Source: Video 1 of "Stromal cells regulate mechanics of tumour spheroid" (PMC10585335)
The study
The authors embed lung cancer spheroids in collagen I gel (2 mg/ml) containing 4 µm beads that serve as markers of gel displacement. A separate fibrin layer on top holds stromal cells or none, so the two cell types are not in direct contact. They test how stromal cells affect spheroid behaviour and gel deformation.

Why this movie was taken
It follows spheroids of SK-MES-1, a human lung cancer line the authors call metastatic, in four conditions. Top left: Control (no stromal cells); top right: ECs (human umbilical vein endothelial cells); bottom left: NFs (normal human lung fibroblasts); bottom right: CAFs (human lung cancer-associated fibroblasts). The images are greyscale and appear to be bright-field, with no colour marker; magenta is text only. Imaging was hourly with a 5x objective; the printed clock runs from 02:00 to 25:00, read as hours. The length of the scale bar (bottom right) is not stated for the movie.

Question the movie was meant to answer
How do the spheroid and its cells behave in the collagen over about a day, and does this depend on which stromal cells, if any, are present?

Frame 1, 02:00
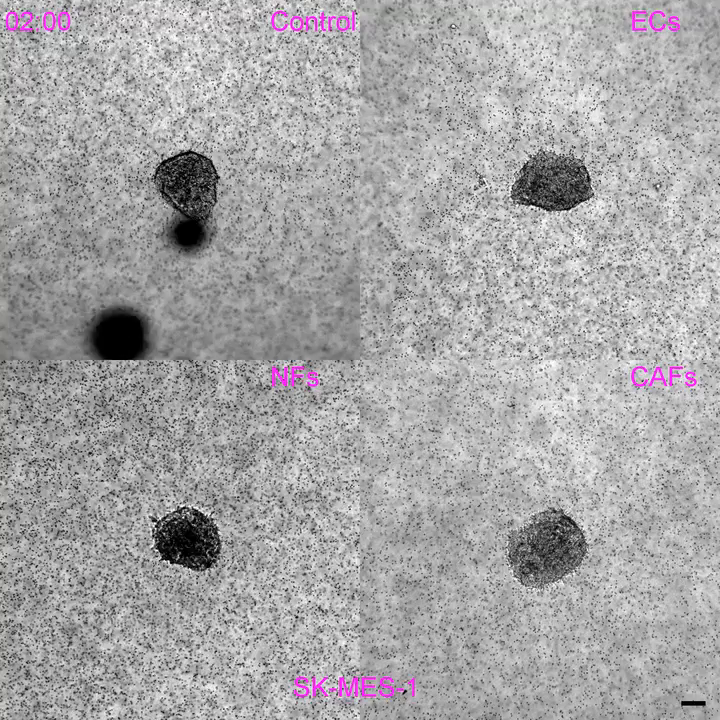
Each panel holds a spheroid of SK-MES-1 lung cancer cells, bound to one another and embedded in collagen I. Stromal cells, where present, sit in a separate fibrin layer outside this view, so any influence must cross the gels, as secreted factors or perhaps as force transmitted through the matrix. In similar systems, rim cells grip collagen through integrins, extend actin-driven protrusions and pull with actomyosin. Fibres are drawn inward, and cells may then leave along them, often helped by matrix-degrading proteases. The beads move with the collagen, so inward drift would report traction and outward drift would suggest pushing or relaxation. The experiment asks whether endothelial cells, normal fibroblasts or CAFs alter this invasion and pulling.

At 2 h all four spheroids are still compact, and the only body apart from them is a small spiky one beside the EC spheroid, probably a stray cell. Protrusions have already begun in three conditions: short spikes around the NF spheroid, a ragged upper edge on the EC spheroid and a very fine fringe on the CAF spheroid. The control is mostly smooth. Starting shapes differ too, from the angular control to the rounder CAF spheroid, so with one spheroid per condition these differences cannot yet be credited to stroma. One frame cannot show bead displacement. The blurred dark bodies near the control are out of focus, possibly other spheroids or bubbles.

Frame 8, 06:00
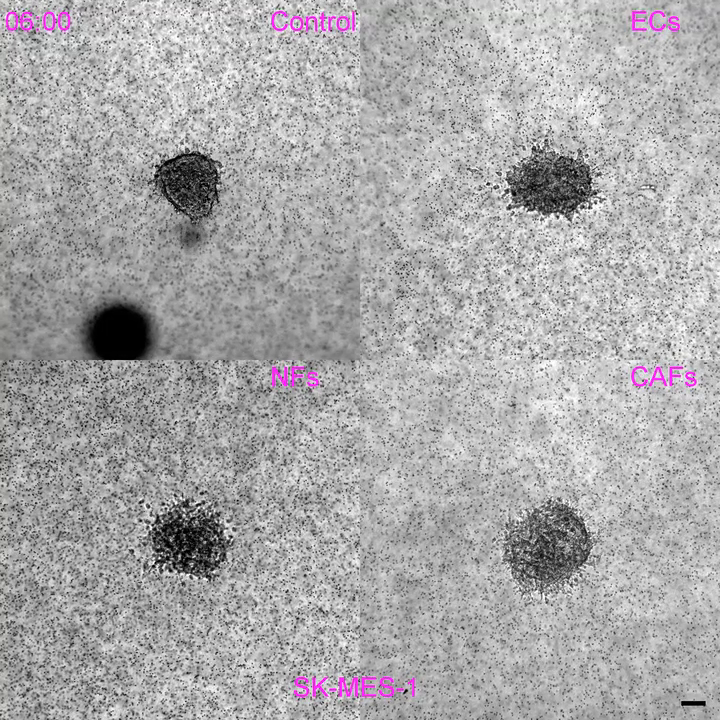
The SK-MES-1 cells have begun both pulling on the collagen and moving into it. Beads drift inward around all four spheroids: near the EC spheroid by about two thirds of the width of a rounded cell, near the control by about a third, and near the NF and CAF spheroids by only a tenth. The drift is largest beside each spheroid and fades with distance, as expected if cells haul fibres in by actomyosin traction; spheroid surface tension can do the same early on (PMC11069407).

Around the EC and NF spheroids, rim cells now protrude as separate knobs and a few appear detached just outside. The EC spheroid's once-smooth lower margin has joined in. The CAF spheroid bears a longer fringe of fine radial spikes, with its body still cohesive. All three widen gradually. Four hours is short for division to explain this, so outward migration and weakening cell–cell cohesion are likelier.

The control grows short spikes and a few knobs on its upper and side margins, but does not widen. It is therefore pulling before it spreads. The lag in spreading fits a stromal stimulus to invasion, but differences in starting compaction could do the same.

The small dark body below the control shrank and almost vanished, so it was more probably a dissolving bubble than a spheroid.

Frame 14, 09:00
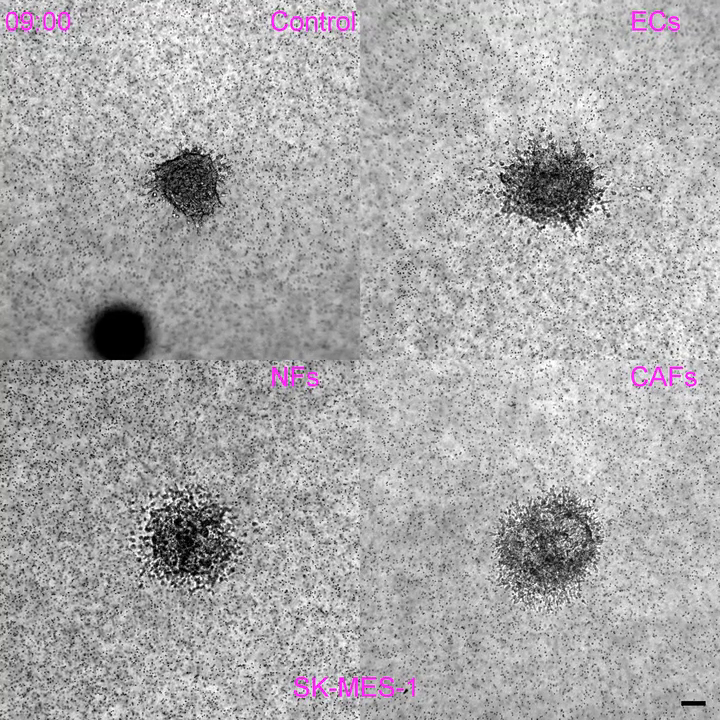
The collagen is now being drawn in fastest, and the control's SK-MES-1 cells have started invading too, so entry into collagen does not require stromal cells. Beads near the EC spheroid have moved inward by more than one cell width since the start and those near the control by about three quarters of one. Around the NF and CAF spheroids the shift is only about a fifth of a cell width. Pulling is therefore strong without stroma as well.

Short protrusions and single knob-like cells ring much of the control's once-smooth rim, while the core stays compact and hardly widens. Stroma could still bring invasion forward, but this spheroid also began smoother-edged.

The other three spheroids keep widening steadily. Around the EC spheroid, rim cells extend in short files and spikes on all sides, probably gripping collagen fibres, and one cell has just left the lower rim on its own. The EC core is darkening, as if cells are packing together or piling up while the matrix is hauled in. The NF spheroid loosens more generally: its margin is breaking into separate rounded cells, with pale gaps between them. The CAF spheroid spreads more evenly behind a thickening fringe, and its body passes slightly more light, probably because cells are dispersing into a thinner mass. A dark line along one side stays where the spheroid's own edge lay at 6 h, now with the fringe outside it.

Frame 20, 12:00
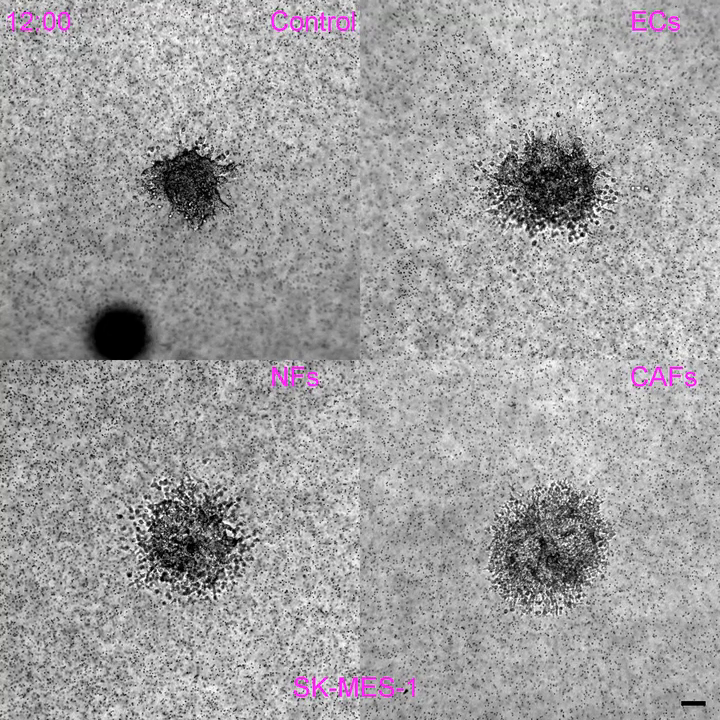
The SK-MES-1 cells are now invading in visibly different ways. The control spheroid sends out a few longer, curved strands, most clearly on one side, while its core stays dense and hardly changes size. These strands are probably elongated cells or short files that keep contact with the core as they grip collagen, so cohesion there still largely holds. Its pull still grows: nearby beads have now been drawn in by about one cell width.

The EC spheroid is shifting from spikes toward dispersal: its lower margin has broken into many separate, rounded cells and now resembles the NF rim. The cell that left this margin alone has run about five cell widths further in three hours, several times faster than the front behind it. The EC core keeps darkening, and the inward drift of beads, about one and a half cell widths in all, is levelling off.

Around the NF spheroid the loose zone has widened, and the dark centre is becoming paler, as expected if cells leave a thick mass. Rounded shapes could mean weaker adhesion or amoeboid-like movement, but single cells are barely resolved.

The CAF spheroid advances as an almost even front, with dark streaks appearing in its body, perhaps from uneven thinning or rearrangement. Beads near the NF and CAF spheroids have stopped moving inward after a shift of only about a fifth of a cell, so these cells spread fastest while deforming the gel least.

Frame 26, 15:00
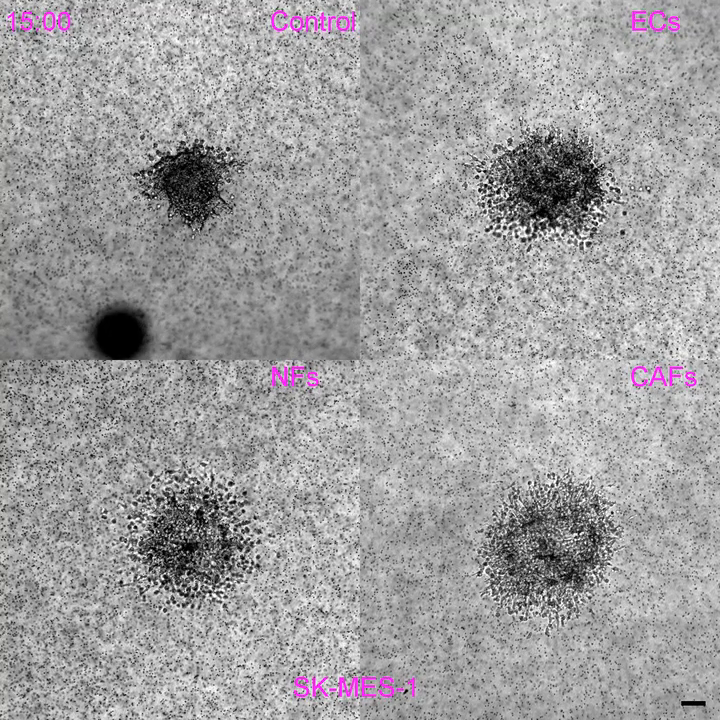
The SK-MES-1 cells keep moving outward, and their modes of invasion are diverging. Around the CAF spheroid, the even front is resolving into densely packed radial files, longest at the lower edge, many of them tipped by a rounded cell body. This suggests cells following one another outward through collagen, although fibres and contacts are not resolved.

The NF spheroid sheds mostly rounded, separate cells, with a few thin elongated ones at its lower left. Its loose halo widens around a smaller dense core, so cohesion is being lost from the rim inward. The EC spheroid is dispersing unevenly, with a broad band of rounded cells along its lower and left margins while the opposite side stays more compact. Its lone cell still runs ahead, now many cell widths from the rim.

The control gains more small cells at its upper rim. Its upper curved strands have broken up into cells, but the pair at the lower right holds its length, so some strands are stable attachments. Its core barely changes.

The pull on the matrix is diverging too. Beads near the control still creep inward, those near the EC spheroid have stopped, and those near the NF spheroid have begun to move back out, a sign that tension there is relaxing as cells separate.

The large dark body below the control keeps shrinking slowly, so it too is more probably a bubble than a spheroid.

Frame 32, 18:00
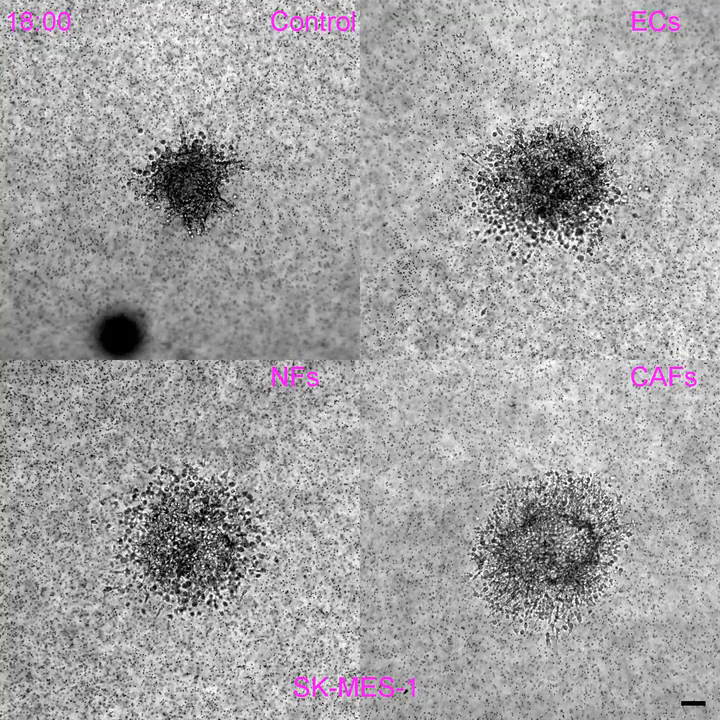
The SK-MES-1 cells are still leaving all four spheroids, and loosening now reaches beyond the rims. In the CAF spheroid, the scattered dark streaks have joined into an incomplete ring around a paler centre, with radial files lengthening outside it. One arc of the ring lies where the spheroid's own edge lay at 6 to 9 h and has not moved since, so the ring probably marks the old boundary, where a thicker remnant meets the outward-streaming cells. Local compaction or a fold could look similar, and bright-field cannot show whether the centre is hollow.

The EC spheroid's rounded cells scatter further along its lower margin, and its formerly compact upper side is now fraying, so its asymmetry was partly a delay. The NF core is fading into speckled, separate cells while its outer halo advances more slowly than before 12 h, suggesting that cohesion is being lost deeper inside.

The control sheds more single cells from its upper and left rim, yet keeps a dense core. A new, long straight strand extends from its upper right, and the older one at the lower right persists. Division may now add cells, but none is resolved.

Beads near the control reach their furthest inward position, a little over one cell width. Around the EC spheroid they have begun to slip back, and around the NF spheroid most of the small shift is undone, so the two dispersing spheroids are letting go while the compact control still holds.

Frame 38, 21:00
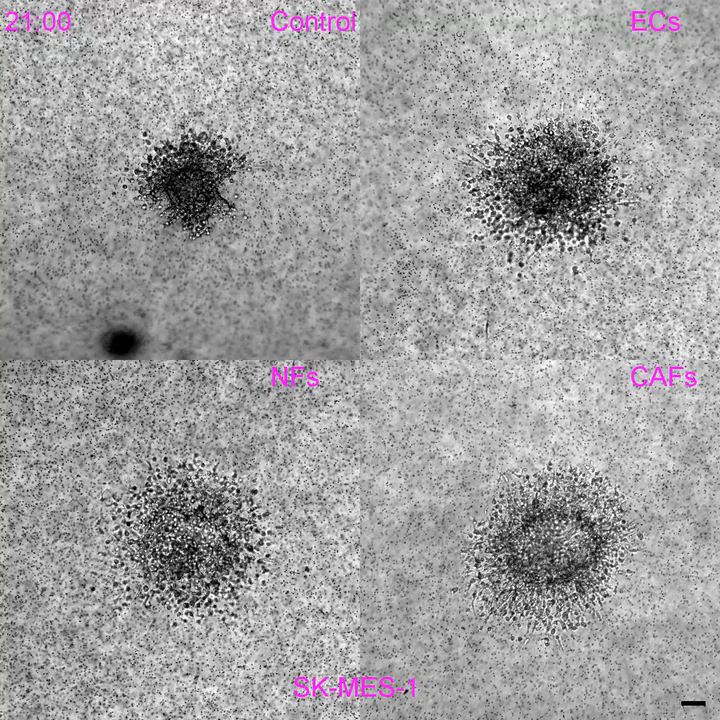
The SK-MES-1 cells are dispersing from deeper layers while the fronts still advance. In the control, a broader band of rounded cells covers the upper and left rim and the whole spheroid keeps widening, at a pace now not far below the others. Its core stays dense, so cohesion is failing from the rim inward there too, later than elsewhere, and the lower margin has started to fray. The straight strand at the upper right is now crowded by rounded cells, while a clear dark strand remains at the lower right.

The EC spheroid sheds more rounded cells from its upper side, and a few cells lie well beyond its lower margin. A thin, straight process or file now reaches out on its right, like one already present at the upper left, so elongated invasion continues alongside rounded dispersal. The lone cell ahead of the lower margin has become long and thin and advances more slowly. The NF halo extends slightly while its core keeps fragmenting into speckled cells.

Around the CAF spheroid, radial files still creep outward. The inner ring is more continuous, stays in place and remains about as dark, so neither a remnant nor a fold can be excluded.

The collagen is relaxing: beads drift slowly back outward near the EC, NF and CAF spheroids and slightly near the control. The dark body below the control shrank sharply, further supporting a bubble.

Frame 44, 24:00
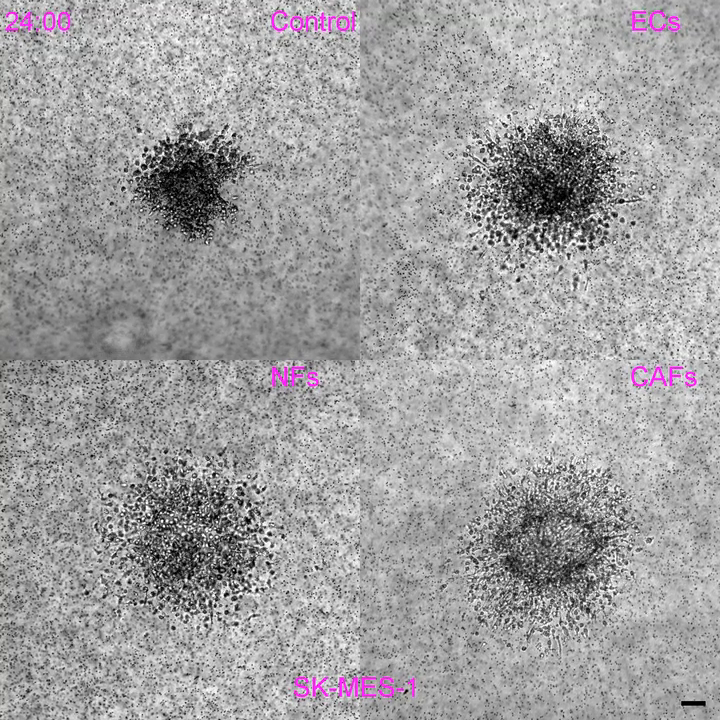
The SK-MES-1 cells keep separating and creeping outward, slowly and without any burst, and the four patterns persist. In the control, the rounded cells of the upper rim have moved further apart, with pale collagen between them, while the dark strand at the lower right has shortened as cells gather round it. Its core remains dense and evenly dark, although the lower margin keeps fraying.

The NF halo widens a little as separate cells spread outward, and its centre stays speckled. EC-condition cells edge further beyond the lower margin, and the thin, straight process or file on the right persists. One cell below that margin swelled into a dark, round body at 22 to 23 h and has now drawn out into a two-lobed shape, as a cell entering division would. The lone cell further out shortened and now appears to be heading back toward the spheroid. Around the CAF spheroid, the lower tips lengthen and a few cells now sit just outside the front. Its inner ring persists, so thinning there is slow at best and a fold remains possible.

Beads keep slipping slowly outward. Around the NF spheroid they are close to where they started, whereas around the EC spheroid and the control most of the inward shift remains, so much of that deformation is either still under load or permanent. The dark body below the control vanished, as a bubble would.

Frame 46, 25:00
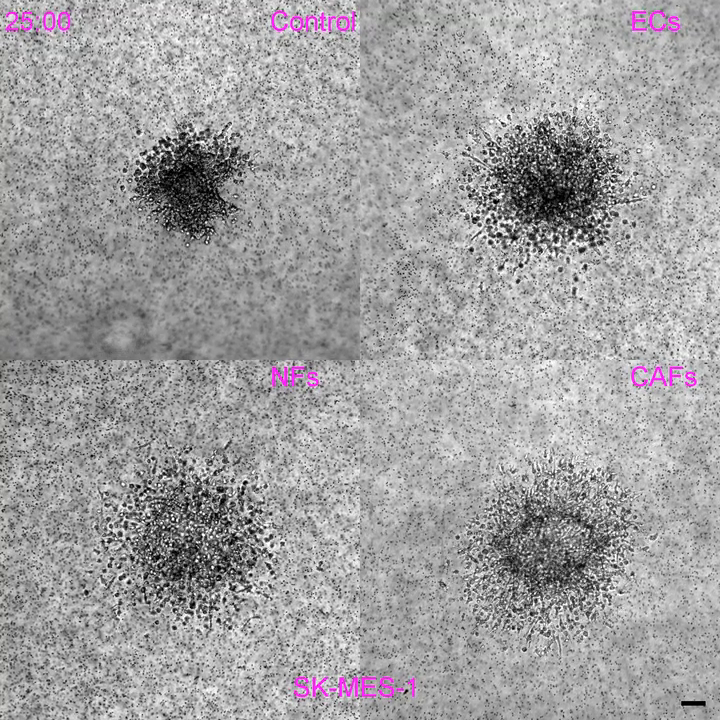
The SK-MES-1 cells end the movie still creeping outward, with only small changes in the last hour. In the EC condition, straight processes or files persist on the right and upper left, so they outlast the hourly sampling and are probably anchored to collagen. Below that spheroid, the two-lobed body has become two separate bodies; since it had rounded up beforehand, division is the likelier explanation, though two cells parting is possible. Thin spikes are clearer at the NF halo, so its cells are not purely rounded. The control's lower margin is loosening further. The CAF ring persists, and files at the upper front look slightly longer.

Overall, invasion occurs without stroma but spreads later and less far. That fits stromal stimulation, and the NF spheroid began no larger than the control, but there is one spheroid per condition. Pulling does not follow the same order. Beads near the EC spheroid and the control remain drawn in by about one cell width, while those near the NF and CAF spheroids are nearly back where they began. The spheroid without stroma thus deformed its gel far more than two that dispersed further.

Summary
SK-MES-1 cells begin as compact spheroids in collagen I, pull the matrix inward and leave from the rim, trading cell–cell cohesion for movement, probably using integrin grip and actomyosin. At 2 h the EC, NF and CAF spheroids already bear fine protrusions. By 6 h these three widen, while the control shows only short spikes and widens from about 9 to 10 h. From 12 to 15 h the patterns diverge: the NF spheroid sheds mostly rounded cells, the EC spheroid disperses unevenly, the CAF spheroid spreads as dense radial files, and the control sends strands from a compact core. From 18 to 25 h loosening goes deeper: the NF centre becomes speckled and a dark ring surrounds a paler CAF centre, while EC and control cores stay dark. By 25 h all have at least about doubled in width, the NF spheroid most (about 2.6-fold); the control front has advanced roughly two thirds as far as the others. Beads drift inward by about one and a half cell widths near the EC spheroid (by 12 to 15 h) and just over one near the control (by 18 h), but only about a fifth near the NF and CAF spheroids, where the shift later largely reverses.

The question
Partly answered. The cells invade in every condition, so stroma is not required. With stromal cells, spreading starts earlier and reaches further. The NF and control spheroids began at similar size, so starting size cannot explain that contrast; initial compaction or edge state could. Gel deformation does not track invasion: it is large in the EC and control conditions and small in the NF and CAF conditions. With one spheroid per condition, dependence on stroma is suggested, not shown, and the three stromal types cannot be ranked.

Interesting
1. Strong pulling goes with a compact, dark core (EC, control), and weak pulling with a thinning, dispersing one (NF, CAF). Dispersed cells may pull individually and cancel out, proteases may soften the collagen, or the NF and CAF spheroids may lie close to the rigid dish base, which would pin the beads. I am sure of the drift, unsure of its cause. In the companion A549 movie the control also pulls strongly and the CAF condition weakly, but the NF condition pulls strongly, so there is no simple stromal rule. Recording spheroid height, adding myosin or protease inhibitors, and relaxing the cells at the end to separate elastic from permanent strain would test this.

2. The CAF spheroid develops a dark ring around a paler centre (18 to 25 h). One arc stays where the spheroid's edge lay at 6 to 9 h, so the ring may be the old boundary around a thinning or dying core, or a fold. A549 spheroids with ECs and CAFs show a similar dark rim and paler centre, so it is not unique to this condition. Confocal stacks with nuclear and cell-death dyes would separate these.

3. Cells look mostly rounded near NFs and radially filed near CAFs, but both rims contain both shapes and their radial alignment is not clearly different, so I hold this contrast loosely. In breast cancer spheroids, CAF signals promote scattering through RhoA/ROCK in the cancer cells (PMC5828213). A lone cell in the EC condition left at about 8 h, ran several times faster than the front and turned back after 21 h, so single cells can move much faster than the mass. Single-cell tracking, conditioned-medium swaps across replicates and ROCK inhibition would test what sets the mode and speed.

